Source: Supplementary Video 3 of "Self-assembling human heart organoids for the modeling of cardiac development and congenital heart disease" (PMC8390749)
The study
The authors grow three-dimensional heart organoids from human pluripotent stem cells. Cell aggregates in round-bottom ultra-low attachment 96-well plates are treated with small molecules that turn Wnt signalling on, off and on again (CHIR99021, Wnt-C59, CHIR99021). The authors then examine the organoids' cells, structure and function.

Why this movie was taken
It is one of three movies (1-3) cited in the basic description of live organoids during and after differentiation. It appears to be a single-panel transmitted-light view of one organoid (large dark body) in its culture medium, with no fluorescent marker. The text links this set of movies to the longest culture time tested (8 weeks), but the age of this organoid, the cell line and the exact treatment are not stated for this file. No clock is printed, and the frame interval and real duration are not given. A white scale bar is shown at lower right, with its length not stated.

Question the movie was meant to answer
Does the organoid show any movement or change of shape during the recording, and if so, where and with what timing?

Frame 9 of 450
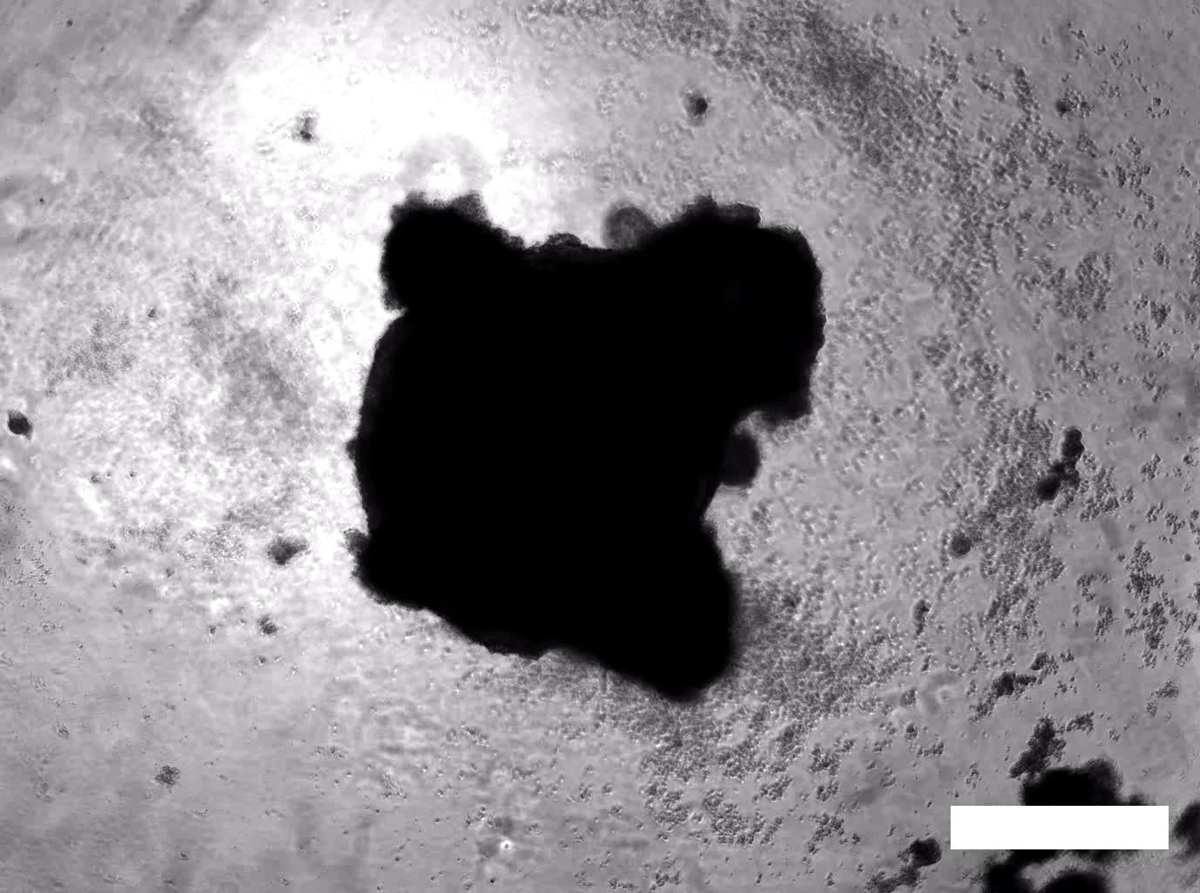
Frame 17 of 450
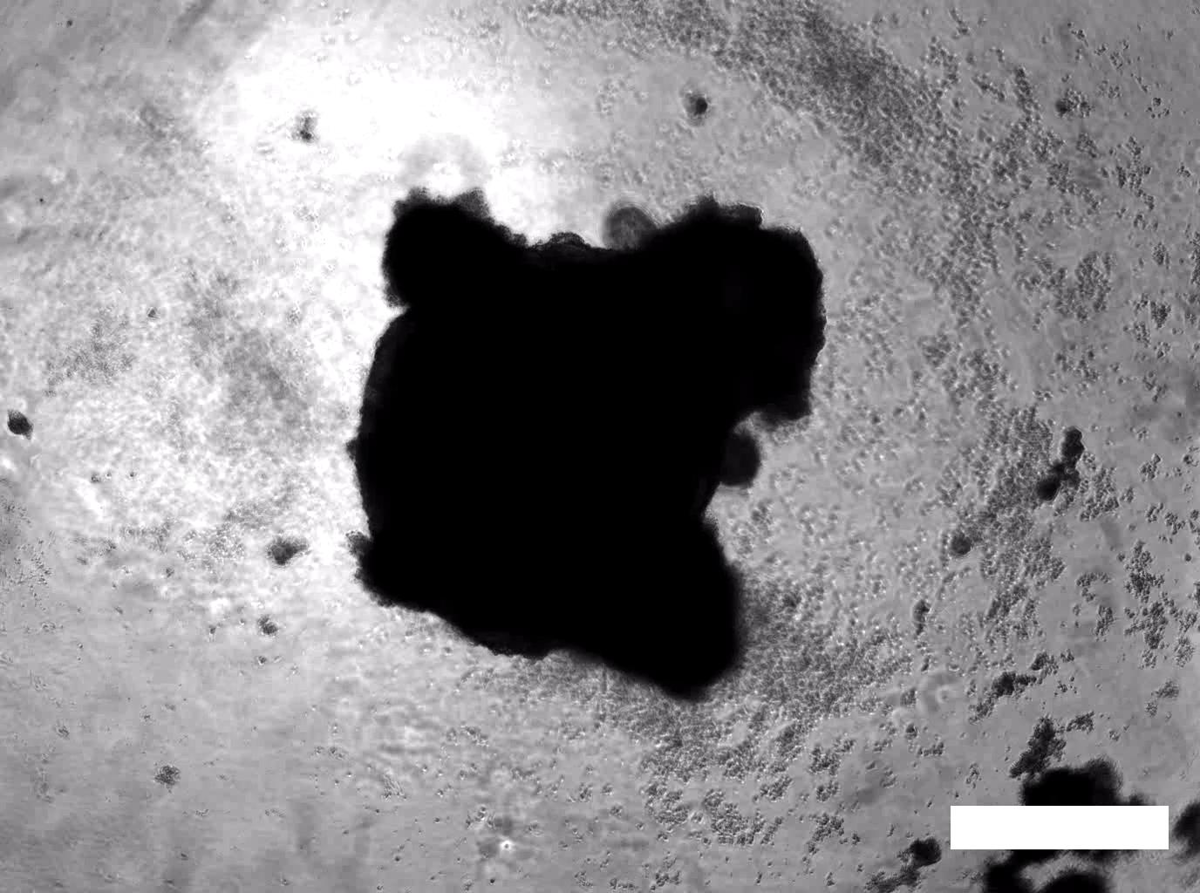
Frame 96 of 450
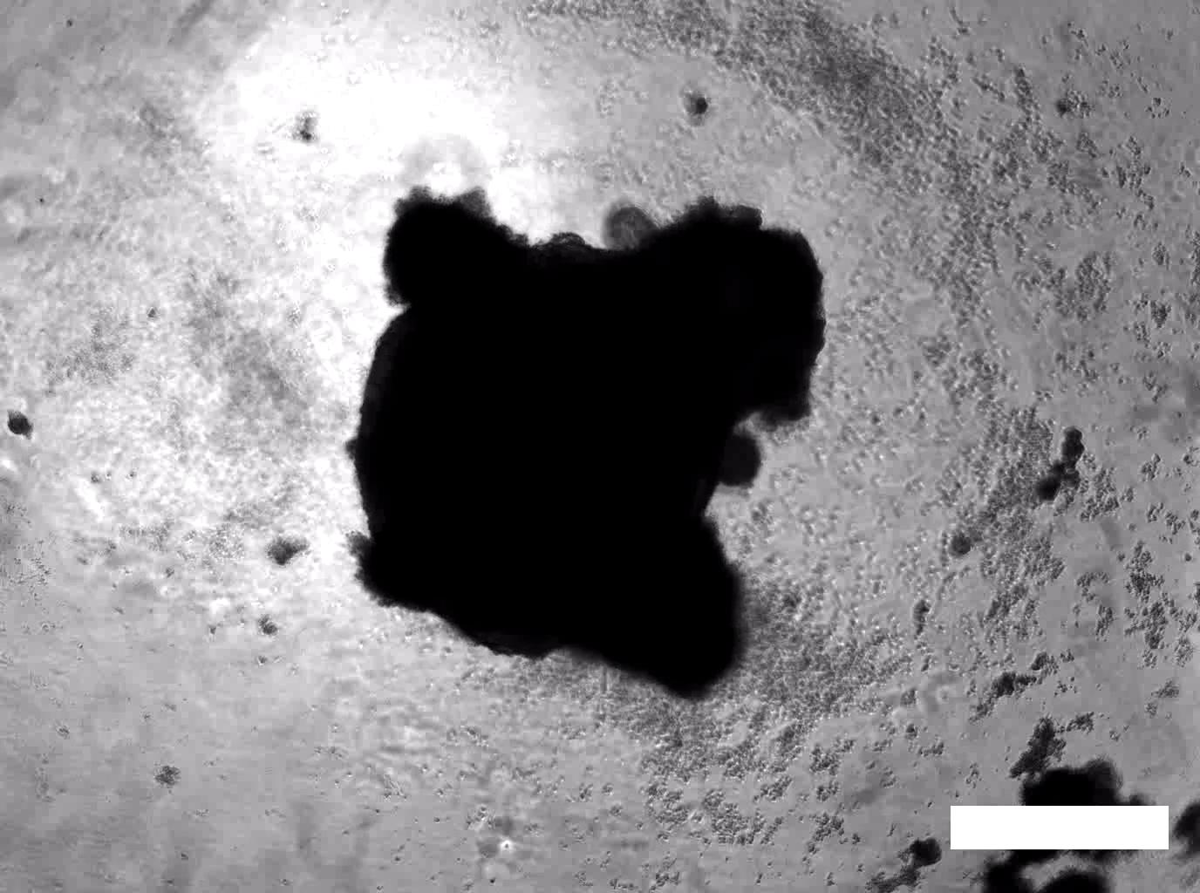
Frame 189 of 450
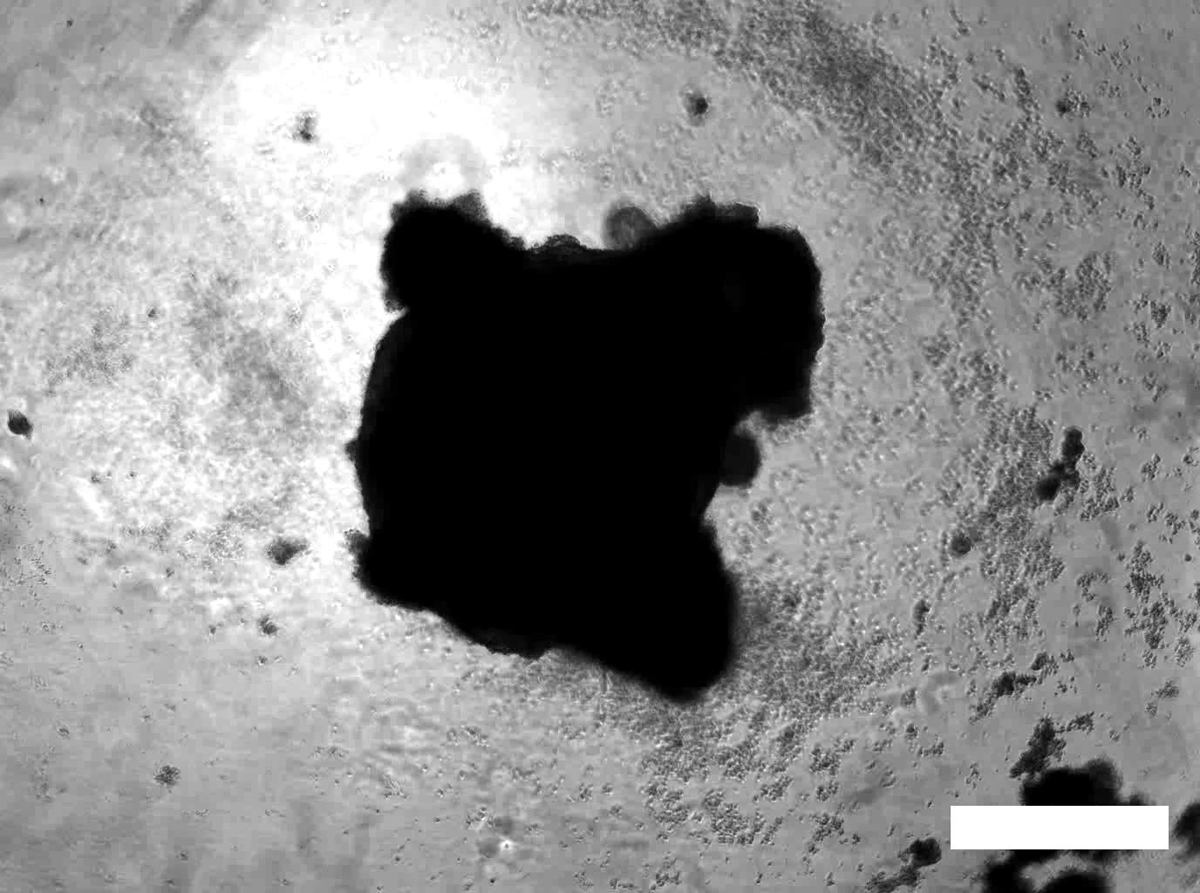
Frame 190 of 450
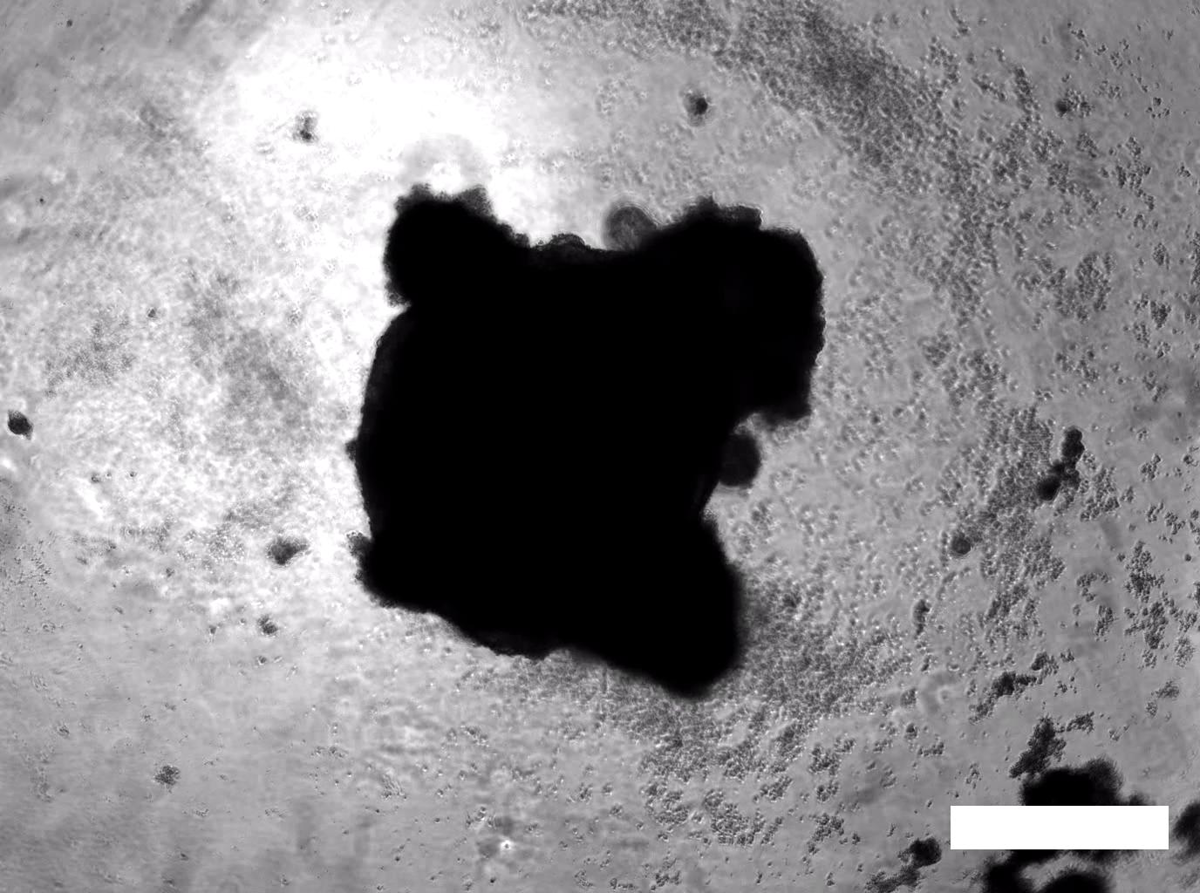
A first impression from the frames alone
Each beat has two opposed strokes, and the counter-stroke of the upper-left lobe is larger than the first pull. Seen: in every complete beat the kymograph at the upper-left lobe shows a brief dip, then a larger rise past rest that tapers off. The notes measure about 0.9% of organoid width for the dip and 1.3% for the rise, with the extreme about three frames after peak shortening, roughly a fifth of the 16-frame cycle. The lower-right lobe shows the reverse proportion. Established: a single twitch in soft, strongly damped tissue should return toward rest and not overshoot by more than the first stroke. Inference: a second muscle region may shorten at a fixed delay, for example two compartments with different activation times or twitch durations, so this may be a sequential two-step beat. Rolling of the mass on the curved well floor, or fluid moving between hidden chambers, could give the same outline. The kymograph line lies between two small peaks of the lobe, so sideways tilt may exaggerate the rise there.

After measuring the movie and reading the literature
Old heart organoid swings both ways each beat
In one eight-week-old lab-grown heart organoid, the lobes swing one way and then back past rest in nearly every one of 27 beats, but the movie cannot show whether one muscle region or several cause it.

What this movie cannot settle comes first. The interior is saturated black and there is no calcium, voltage, staining or side view of this organoid, so the cause of its motion is inferred.

What is seen is a repeatable two-way beat in one organoid, iPSC-L1 after 8 weeks. Following 360 outline points through 27 beats, the top of the upper-left lobe goes in about 5 px and then out about 5.6 px, peaking two or three frames later in 27 of 27 beats. The background stays still where tested, and three thresholds give the same shape. The first reader's proportions shrink: stroke 1 lasts one or two frames and is undersampled, so the upper-left counter-stroke is at most 10-20% larger, while in the lower-right lobe it is about half.

The lobes do not travel as one plate. The left lobe spacing shortens 2.6% while the right lengthens 2.3% (26 of 27 beats), and both reverse three frames later (27 of 27). The upper-left and lower-right lobes appear to rotate in opposite senses and both reverse; the lower-left barely reverses. Image-plane shift and rotation explain 25% of the motion.

This excludes simple image-plane rolling but does not show two muscles. The two strokes are 79% mirror images, and rigid tilt with free depth reaches 89%, leaving 11% against about 2% noise. One contraction combined with slow settling on the curved floor could overshoot without inertia (inference).

The other movies are mixed evidence. Neither day-15 organoid (0 of 2) reverses strongly, but both have a few edge segments with weak two-way motion, and both have a second spatial mode. Edge regions differ in timing or duration in 2 of 2. In the day-14 calcium movie onset is nearly simultaneous, against a long delay, while duration varies by region. Age, shape and individual are confounded, since only one 8-week organoid was filmed.

The source uses the movie only to show lasting beating; Figs 1, 4 and 6 and the passages read contain no motion or activation map. The nearest opened report describes fused multi-chamber cardioids with calcium spreading from the atrial part; 3D cluster imaging shows that viewing orientation changes contraction traces. What remains new is a mechanical description of one organoid.

Verdict: a real two-way rocking and bending, most likely from regionally uneven contraction (about 50%), with one contraction plus rocking close behind (about 40%). A chamber-like sequential beat is possible but unproven (about 15%, within the first).

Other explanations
1. One contraction plus whole-body rocking on the curved floor with slow settling (about 40%). For: -0.79 mirror correlation; a 3D rigid-tilt model with free depth per point explains 89% with one tilt direction that reverses. Its tilt angle has no absolute meaning because depth and angle trade off. A fast shape change plus a lagging opposite tilt can overshoot without inertia (inference), so the first reader's 'a damped twitch should not overshoot' does not exclude it. Against: it does no better than one arbitrary mode, needs steep depth changes within a lobe, and leaves 11% against about 2% noise. This disfavours purely rigid motion (in the small-angle model used), not rocking plus one contraction.
2. True sequential two-compartment beat, atrium-like then ventricle-like (about 15%, a subset of the best explanation). For: fixed 2-3 frame delay, alternate lobe spacing. Against: no staining or calcium for this organoid; near-synchronous onset in Movie 11.
3. Fluid moving between chambers (about 5%). Untestable; interior opaque.
4. Camera, compression or threshold artefact (below 2%). Still background, varied beat phase relative to the roughly 10-frame compression refresh, three thresholds.

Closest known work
Nearest: PMC11035500 (opened by passages; a highlight of Schmidt 2023 multi-chamber cardioids, original not found in the searches). Same: several compartments contract in a coordinated way, with calcium coming to spread from the atrial part. Differs: compartments separately made and fused, calcium measured. Left as new: only a mechanical description, a two-way beat in one self-assembled 8-week organoid.
PMC10643565 (opened by passages): label-free 3D contraction analysis; trace shape depends on viewing orientation. No two-stroke reversal in the passages read.
PMC10716495 (opened by passages): later organoids of the same family, day 30, with atrial-, nodal- and ventricular-like potentials and large chambers; single-cell traces. No sequential contraction in the passages read.
PMC7471119 (opened by passages): mouse organoids with atrium- and ventricle-like parts; motion vectors show contraction and relaxation.
PMC8390749 (source, opened by passages): beat rate and day-15 chamber markers only.
PMC5805275 (not opened): general video contraction tool.

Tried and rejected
- Phase correlation of lobe patches locked onto the static background (sub-pixel values while the edge moved 5 px); discarded.
- In-plane rigid removal: upper-left residuals stay at -3.7 and +3.8 px, so the stated refutation fails for image-plane rotation. It cannot dispose of out-of-plane tilt.
- 3D rigid tilt with free depth: 89%, neither sufficient nor negligible.
- Local rigid fits are imperfect: 64-91% of lobe motion at stroke 1 for the four lobes, and only 24% for the nearly still left body.
- Diagonal lobe spacings change little: upper-left to lower-right by 2 px of 476, so the alternation is specific to the two sides.
- Whole-movie SVD of Movies 1 and 2 was dominated by tracking jumps; beat-averaging used instead.
- Literature searches for alternating organoid contraction gave no direct match.

